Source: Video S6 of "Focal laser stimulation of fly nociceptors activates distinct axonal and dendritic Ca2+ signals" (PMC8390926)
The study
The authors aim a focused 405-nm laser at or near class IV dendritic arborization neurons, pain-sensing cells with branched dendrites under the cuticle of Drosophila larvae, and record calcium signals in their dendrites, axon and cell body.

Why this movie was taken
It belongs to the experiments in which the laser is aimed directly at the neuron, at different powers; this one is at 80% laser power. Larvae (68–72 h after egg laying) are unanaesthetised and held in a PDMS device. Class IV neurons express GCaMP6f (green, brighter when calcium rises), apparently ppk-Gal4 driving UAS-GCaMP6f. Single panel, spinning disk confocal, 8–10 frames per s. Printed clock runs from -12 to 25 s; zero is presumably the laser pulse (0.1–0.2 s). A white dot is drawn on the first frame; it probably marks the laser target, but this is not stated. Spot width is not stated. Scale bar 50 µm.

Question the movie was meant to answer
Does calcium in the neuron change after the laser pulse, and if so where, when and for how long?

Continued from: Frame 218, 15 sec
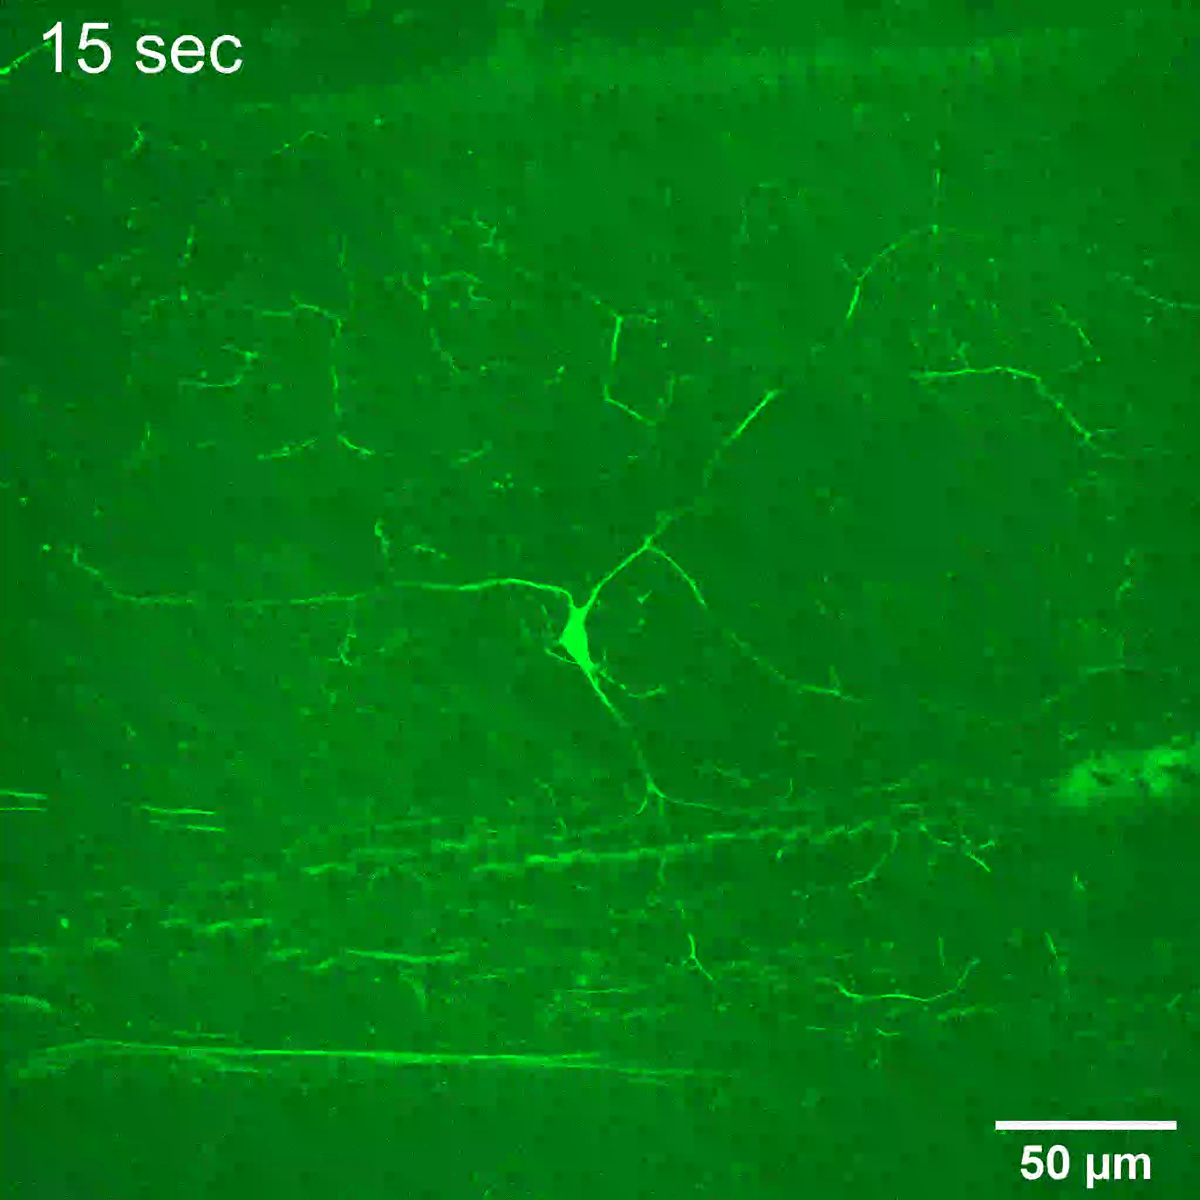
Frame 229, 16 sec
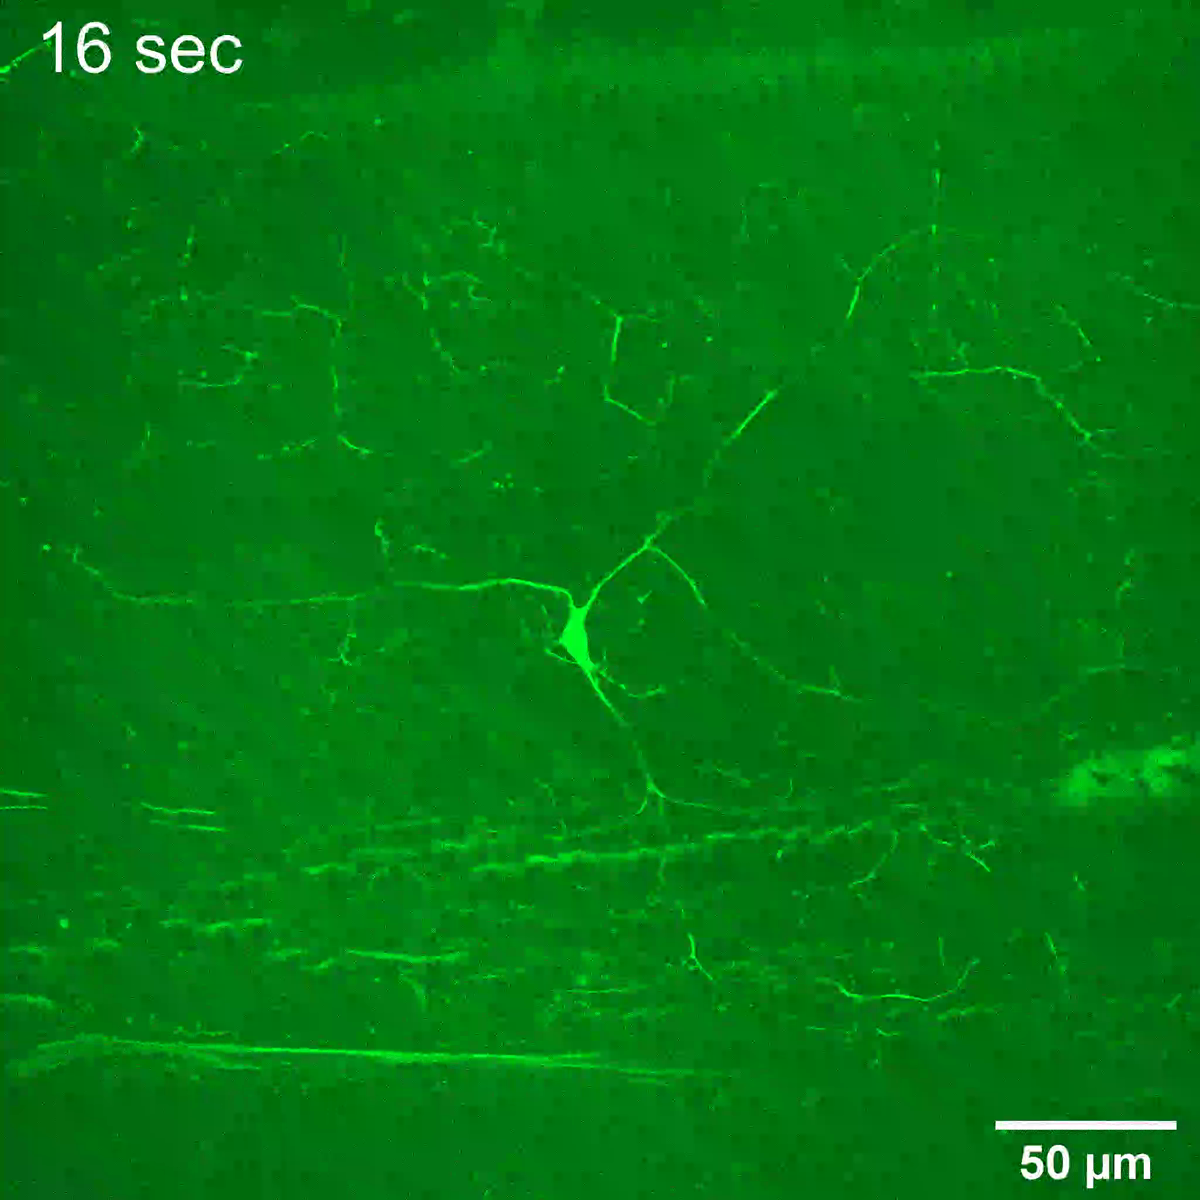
The neuron shows no measurable further loss of calcium over this second, about 16 s after the pulse. GCaMP6f holds steady in the primary stems, along the long side dendrite and in both outer branches of the forked dendrite, whose gaps neither widen nor close. One fine twig on the far side of the arbor breaks up a little, which is too little to indicate a calcium change. Much of the fine arbor remains easier to trace than at rest, so its calcium has probably not quite returned to baseline, although the main dendrites are no brighter than they were just before the pulse. The interval again falls between two of the regular compression steps, so the stillness does not show that clearance has stopped.

The soma stays bright near the display's ceiling. Only the long streak clearly shifts, bending and splaying again at one end late in the interval, while the soma and dendrites hold position. This is probably local body-wall movement or a focus shift; nothing suggests an escape response or renewed firing.

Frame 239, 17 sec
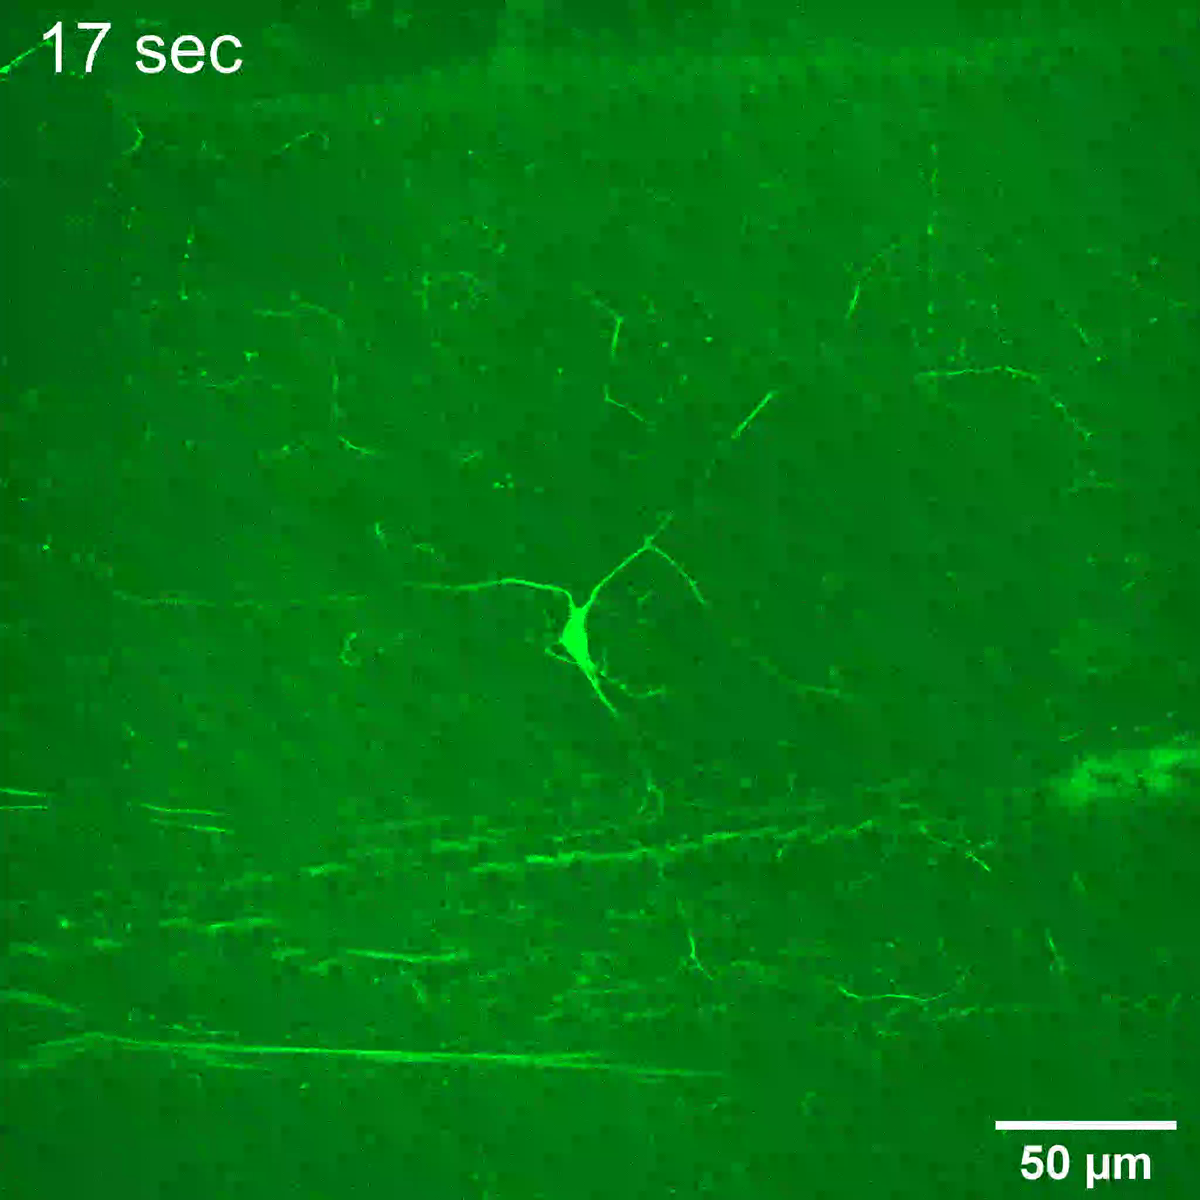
The neuron probably continues to clear calcium from its dendrites about 17 s after the pulse, and as much of its fine arbor is now traceable as at rest. GCaMP6f fades in all three main dendrites beyond their stems. The outer half of the long side dendrite is barely traceable, the trunk toward the serrated rows breaks some 30 µm from the soma, and both branches of the forked dendrite survive as separated pieces. These stretches are now dimmer than before the pulse. Calcium clearance alone would normally stop near the resting level, so focus drift or bleaching must contribute, and this cannot be taken as the moment of recovery.

The drop comes in one step early in the second, followed by stillness, which supports the view that the quiet at 16 s was compression hiding a continuing decline. The strongest cuticle folds and the distant patch largely hold during this step, arguing against a sudden general dimming, but both are weaker than before the pulse. The soma stays near the display's ceiling. The stems beside it remain bright and, unlike the stretches farther out, brighter than at rest, so they may clear calcium more slowly or now lie in better focus.

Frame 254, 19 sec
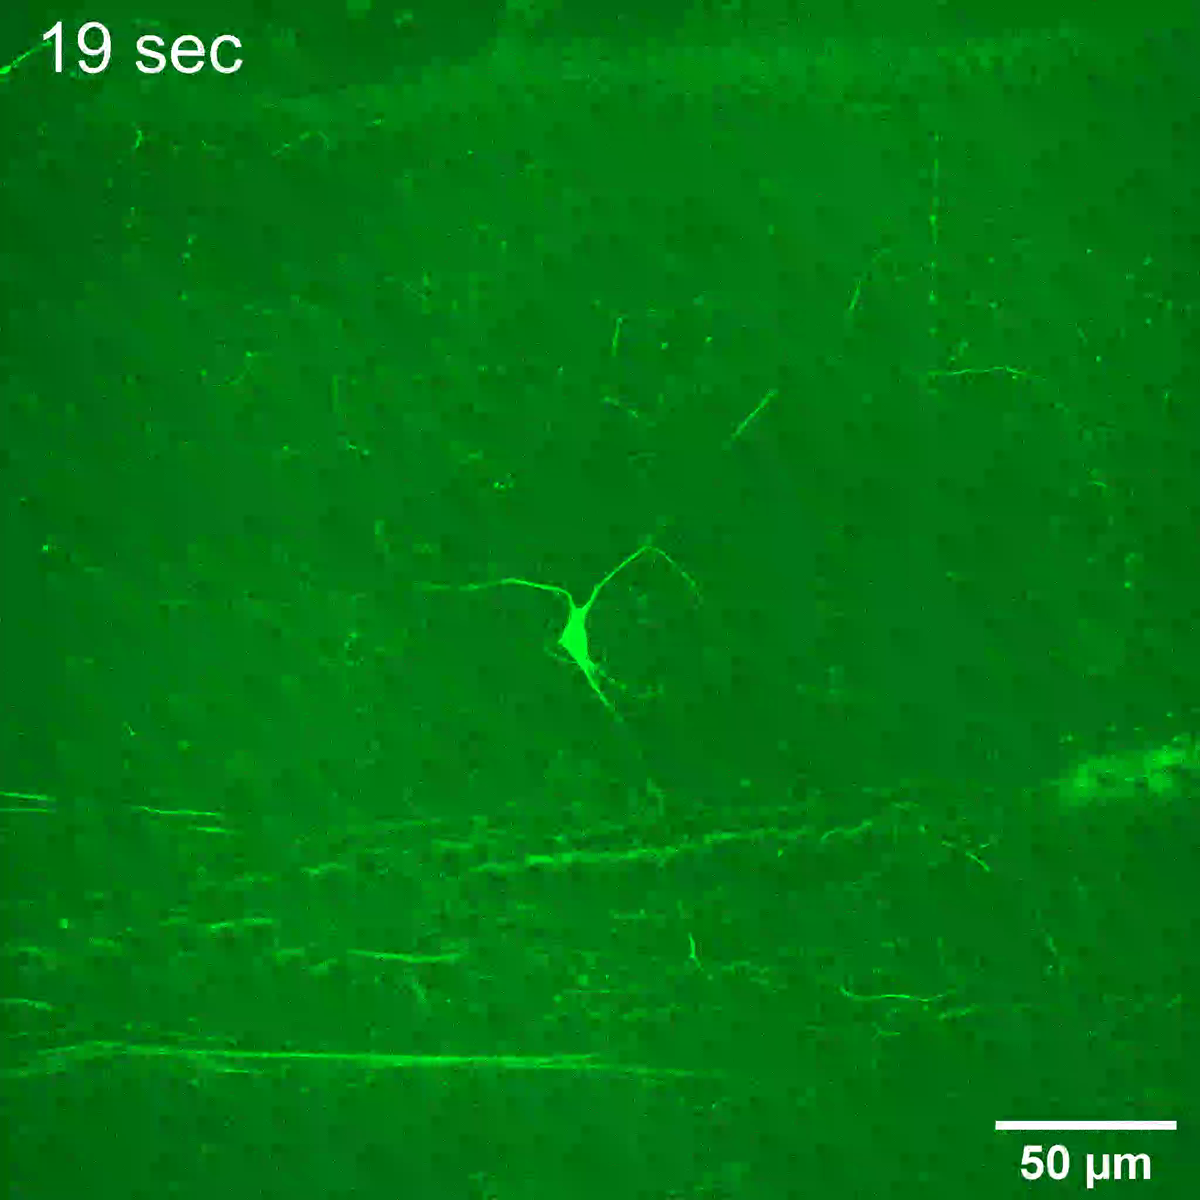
The neuron probably keeps lowering its dendritic calcium about 19 s after the pulse, and most of its fine arbor is now near the detection limit. GCaMP6f fades beyond all three primary stems. The outer half of the long side dendrite disappears, leaving about 45 µm attached to the soma, the forked dendrite's branches thin just past the split, and many twigs vanish. The side dendrite could be followed farther at rest, so its loss here cannot simply mean calcium has returned to baseline; focus, compression or some bleaching probably adds to it.

The fading comes in two steps, about 1.5 s apart, with quiet between them and softer cuticle folds, so its timing still cannot be trusted. The trunk toward the serrated rows goes against the trend, becoming faintly continuous across the gap I noted at 17 s, which confirms that such gaps are not breaks in the dendrite.

The soma stays bright, though the fine processes beside it dim. It holds its position, with no escape movement.

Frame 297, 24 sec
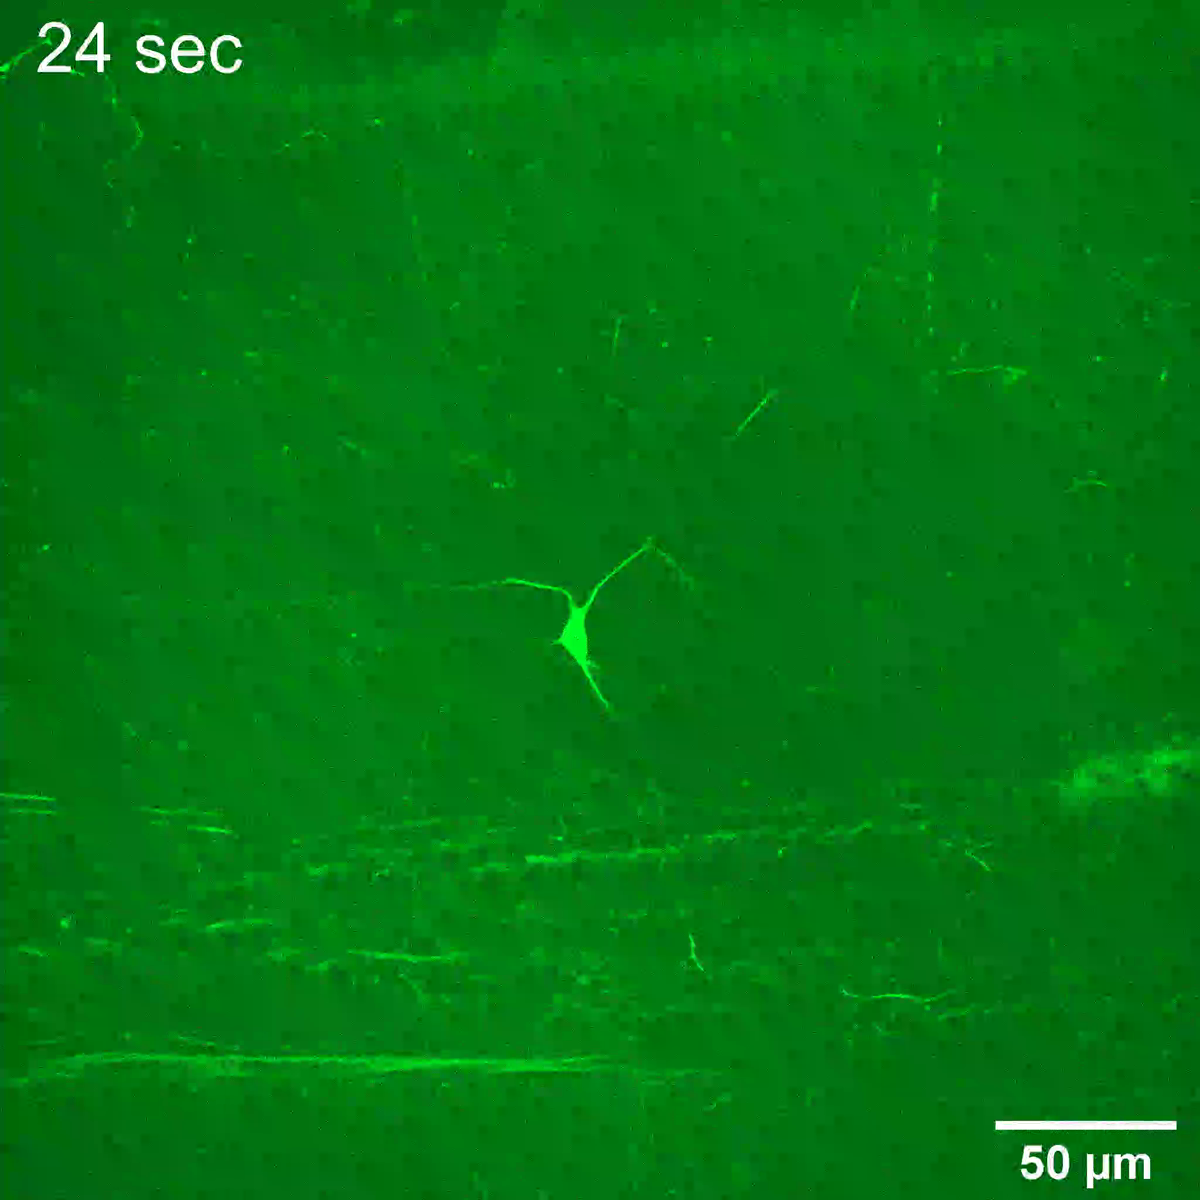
The neuron has probably cleared most of the calcium from its outer dendrites by 24 s. GCaMP6f fades further during the first two to three seconds, then changes little: the trunk toward the serrated rows now ends about 20 µm from the cell body, the fine processes beside the soma disappear, and the forked dendrite's lower branch dims just past its split. The quieter finish fits a decline nearing its floor, but dendrites once traceable at rest are now missing. Some bleaching, focus loss or compression must therefore contribute, and these frames cannot fix the recovery time.

Close to the soma the pattern reverses: the stems of the side and forked dendrites, within about 20 µm of the cell body, are still clearly brighter than at rest, while stretches from about 30 µm outward are dimmer. Calcium may stay raised near the laser target, or the focal plane may have tilted toward the soma. A few distal segments that sharpen at the edges of the field favour some tilt.

The soma remains bright, but its exposed part was almost as bright before the pulse, so this is not evidence of raised calcium. The lower soma and trunk base have drifted back close to the position they held before the pulse. The cell body shows no visible swelling or blebbing, although that does not exclude laser injury. Only the long streak shifts and broadens, so no escape movement is evident.

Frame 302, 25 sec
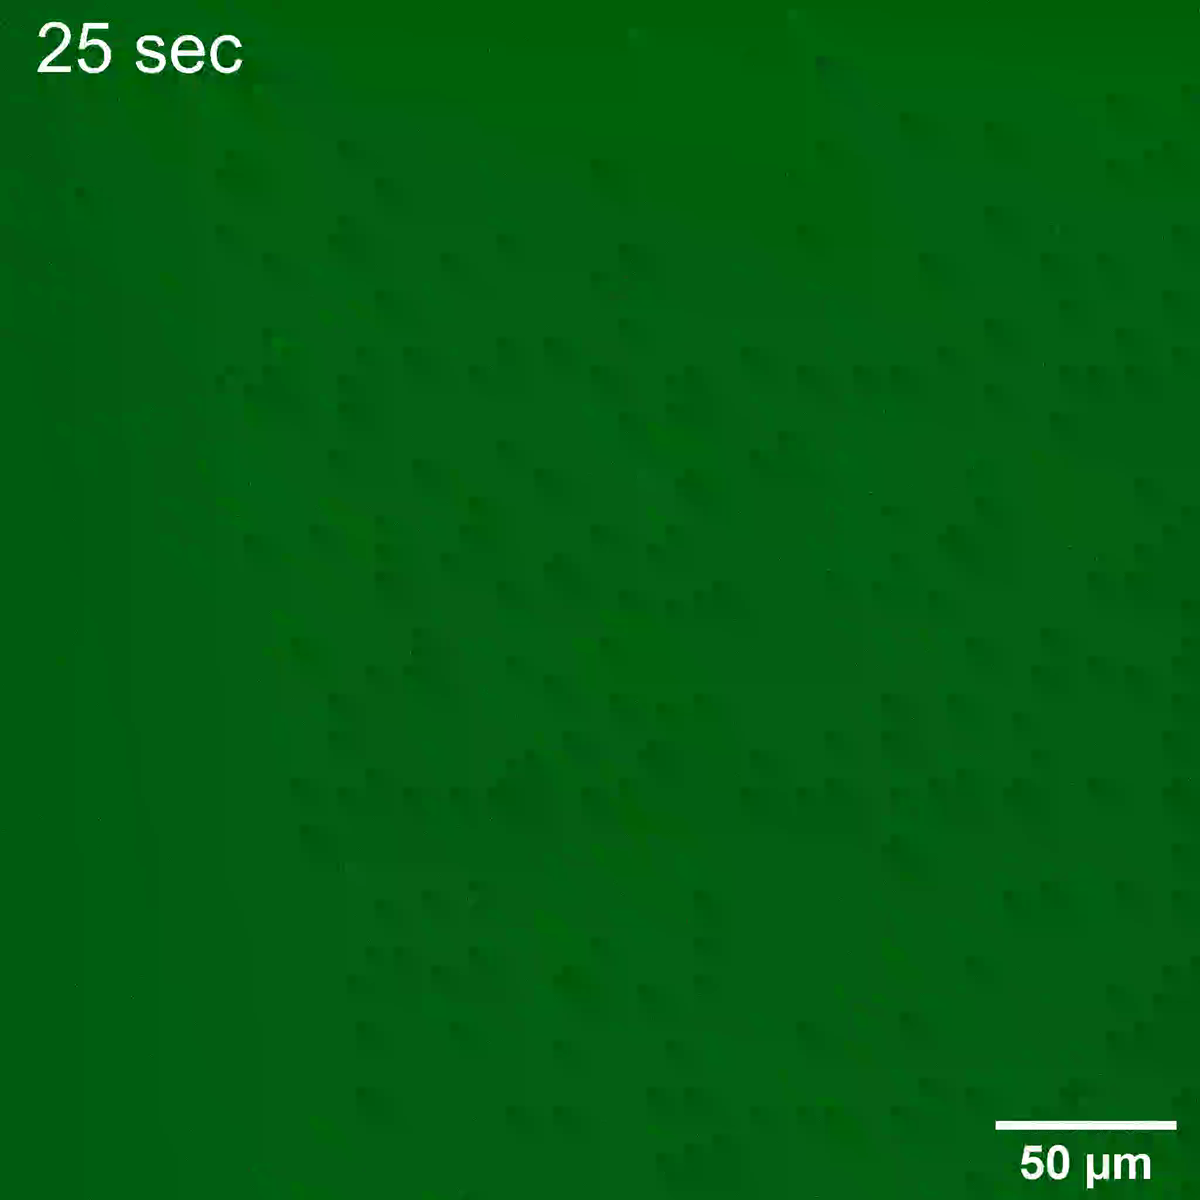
The neuron shows no further change in calcium up to the last usable view at 25 s: the soma and the stems beside it stay bright, and the cell holds its position. The whole field then goes dark within a few tenths of a second. The autofluorescent cuticle folds and the distant patch vanish along with the neuron, so this is probably the excitation light or recording ending, not calcium clearance, cell death or movement out of focus.

As the light falls, the cell body briefly shows a bright rim around a darker centre. This may be the nucleus, since GCaMP6f is largely cytoplasmic in other work, and it suggests that saturation was hiding detail in the soma; heavy compression could also produce it. It does not change the reading of the dark soma just after the pulse. There the upper end of the cell body, bright at rest, had dimmed as well, which fits bleaching by the beam rather than a nucleus.

The movie therefore supports a cell-wide calcium rise starting within about 0.1 s of the pulse and a dendritic decline over many seconds, but leaves the soma's response and recovery unresolved.

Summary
Class IV neurons spread sensory dendrites beneath the larval cuticle. In other work, noxious stimuli depolarise them, voltage-gated channels admit calcium, and axonal spikes drive escape rolling. Here the neuron stayed at rest until the pulse: fine branches varied only in a patchwork set by compression, and slow bleaching or focus drift had begun. The pulse shows as one frame of light across the field within the clock's zero second. In the next frame, about 0.1 s later, all three main dendrites and branches more than 150 µm away had brightened. No travelling front was resolved, so depolarisation probably spread and opened calcium channels locally, as happens when the soma is heated (PMC4786431). The soma around the target instead darkened below its resting brightness and refilled within about a second, probably bleaching. The arbor peaked at 1–3 s, fell to about half by 7 s and neared its resting appearance at 15–17 s, probably as pumps and exchangers outpaced entry. Compression made this decline look stepwise. The lower soma and trunk base shifted 3–4 µm within about 0.7 s of the pulse and drifted back over many seconds; this may be a small twitch or heating, but no escape movement was evident, though the device restrains the larva. The final darkness at 25 s ended the usable recording, not the calcium response.

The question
Mostly answered for the dendrites. Calcium rises after the pulse throughout the visible arbor, starting within about 0.1 s near and far alike, peaks at 1–3 s and is about half gone by 7 s. By 15 s the main dendrites, and by about 17 s the fine arbor, are no clearer than before the pulse. The exact duration cannot be measured, because most stretches end dimmer than at rest, as do the autofluorescent folds, implying bleaching, focus loss or both. Another directly targeted neuron in the same study shows the same arbor-wide rise, back near rest by about 12–14 s. A recording with the beam aimed beside a neuron shows the same flash but only a small rise in one branch, so the flash itself does not light the arbor. The soma's response is unknown: the mark hides its centre, the beam darkens it, and its exposed part was already near the display's ceiling at rest. The axon was never identified. Heating fits the arbor-wide rise, which in other work heat evoked and blue light did not (PMC4786431), but this movie cannot separate heating from light sensing or injury.

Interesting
1. The whole arbor responds without a resolved front, faster than calcium diffusion from the soma allows. I am confident of the near-synchrony at about 0.1 s resolution, less so of channel-mediated spread. Faster raw imaging, a voltage indicator and class IV-specific knockdown of voltage-gated calcium channels would test it.

2. The dendrite stems within about 20 µm of the soma are still brighter than at rest at 24 s, while stretches from about 30 µm outward are dimmer. Calcium could stay raised near the laser target through slow clearance or membrane injury; laser cuts of class IV neurites raise somatic calcium for seconds or longer (PMC11379402). A tilt of the focal plane would look the same, so my confidence is low. Ratiometric imaging, a calcium-insensitive membrane marker and a membrane-leak dye could separate these.

3. From 1 to 7 s, fine terminal branches near the distant autofluorescent patch appear to form a nearly closed loop roughly 10 µm across. Class IV sister dendrites normally avoid each other, so it could be branches crossing at different depths, perhaps where epidermis encloses one, growth around a cuticular structure, or a projection artefact. I am fairly sure of the shape, unsure of its cause. A membrane-marker z-stack with labelled epidermis would show whether the branches touch.

